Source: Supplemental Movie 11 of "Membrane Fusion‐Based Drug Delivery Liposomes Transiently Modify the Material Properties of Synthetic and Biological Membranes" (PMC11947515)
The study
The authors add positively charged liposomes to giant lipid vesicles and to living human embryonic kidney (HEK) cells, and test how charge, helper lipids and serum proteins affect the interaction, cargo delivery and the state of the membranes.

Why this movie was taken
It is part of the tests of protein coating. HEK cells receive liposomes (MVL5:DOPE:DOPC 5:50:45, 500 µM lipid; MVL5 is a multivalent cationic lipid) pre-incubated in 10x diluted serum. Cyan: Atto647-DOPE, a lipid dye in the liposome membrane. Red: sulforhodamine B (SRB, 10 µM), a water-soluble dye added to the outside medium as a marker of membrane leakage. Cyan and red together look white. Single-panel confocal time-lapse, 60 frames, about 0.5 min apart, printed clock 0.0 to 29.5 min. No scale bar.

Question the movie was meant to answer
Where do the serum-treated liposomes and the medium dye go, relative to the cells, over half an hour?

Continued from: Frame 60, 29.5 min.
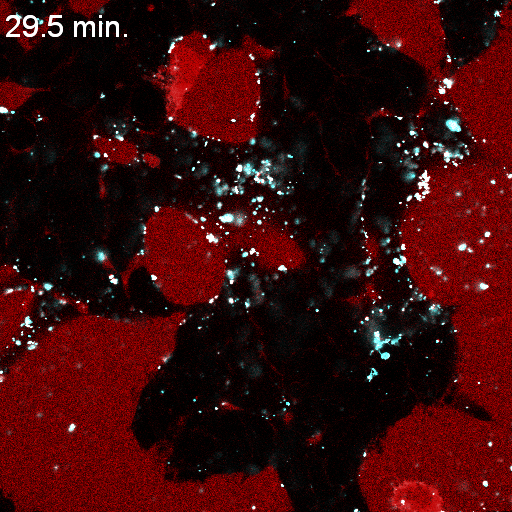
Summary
HEK cells enclosed by negatively charged, glycan-bearing plasma membranes meet cationic, fusion-prone liposomes that serum proteins probably coat. At 0.0 min the cells exclude SRB, and liposomes dot their exposed edges and one cell-cell contact. Frames from 1.5 to 4.0 min are misplaced or corrupted images and report nothing about these cells. From 4.5 min the original field returns, with the same pockets, lipid-rimmed sphere and SRB-rich body.

Depth changes shape much of what follows. The section climbs over the cells' upper surfaces until 8.0 min; at 8.5 min the two dyes sample different depths, and the apparent SRB flood reverses by 9.0 min, so it was not leakage. From 9.0 to 18.0 min the section lies near the glass and sinks a little further: small particles in separate pockets brighten together, so most of that gain is liposomes already stuck to the substrate coming into view. At 18.5 min the section rises and reveals many cell-associated liposomes. Some accumulation is real: an aggregate settles onto a cell by 21.5 min. Cell edges and bleb-like vesicles keep remodelling, including one abrupt edge retraction at 21.5–22.5 min. At 29.5 min most cells remain sealed and heavily decorated.

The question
The movie answers partly. Serum-treated liposomes go to cell margins, cell surfaces and the substrate, and remain as spots or aggregates (7.0, 18.0 and 29.5 min). SRB stays mainly in the medium and clefts, while most cell interiors remain dark (0.0, 9.0, 18.0 and 29.5 min). The authors' movie of 500 µM DOTAP:DOPE liposomes shows what leakage looks like, with whole cells filling with SRB; that does not happen here. No intact cell gains a continuous Atto647-DOPE rim. In other cells, fusogenic DOPE-containing liposomes stain the plasma membrane evenly, whereas DOPC ones stay as dots and are endocytosed [PMC6669649], so extensive fusion is unlikely.

The authors describe liposomes and SRB as co-internalised. The movie supports this without proving it: many spots over dark cell interiors carry some SRB, and over 30 seconds about 43% of these spots shift or vanish, against 16% of similarly bright spots facing medium. Mobile surface particles remain possible, and no endosome marker is present. Single-particle fusion or slight leakage could be missed, and depth changes prevent counting. In other work a protein corona shifts fusogenic liposomes from fusion to endocytosis [PMC11106281]. However, the authors' serum-free movie of the same lipids also shows mainly spots on SRB-excluding cells, so these movies alone do not reveal a clear serum effect.

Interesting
1. A sphere beside a cell has an even Atto647-DOPE rim yet excludes SRB (0.5, 4.5–8.0 and 15.0–15.5 min), so it stays sealed while bobbing through the section. It may be a bleb whose membrane accepts liposome lipid more readily than the cell's, perhaps through reduced glycocalyx or cytoskeletal support, or it may be a giant liposome. Confidence is low. Label the plasma membrane beforehand, then compare lipid transfer to induced blebs and intact cells.

2. A mainly Atto647-DOPE string lies over one cell from 0.0 min, is seen whenever the section returns to that level, gains a compact spot at 16.0 min, and appears as a larger branched form from 18.5 to 29.5 min. It could be a lipid-dyed tubule or an anchored aggregate partly shielded from SRB. Its persistence is fairly certain, its identity is not. Z-stacks with membrane and endosome markers, or correlative electron microscopy, would distinguish these.

3. Many liposomes carry SRB as well as lipid dye. Spectral bleed-through is an unlikely cause, because at 8.5 and 18.5 min, when the dyes sampled different depths, many spots showed only one of them. Anionic SRB probably adsorbs to the cationic particles and could ride into cells with them, so SRB spots inside a cell would report uptake rather than leakage. Confidence is moderate. Use a neutral dextran tracer and an endocytosis block.

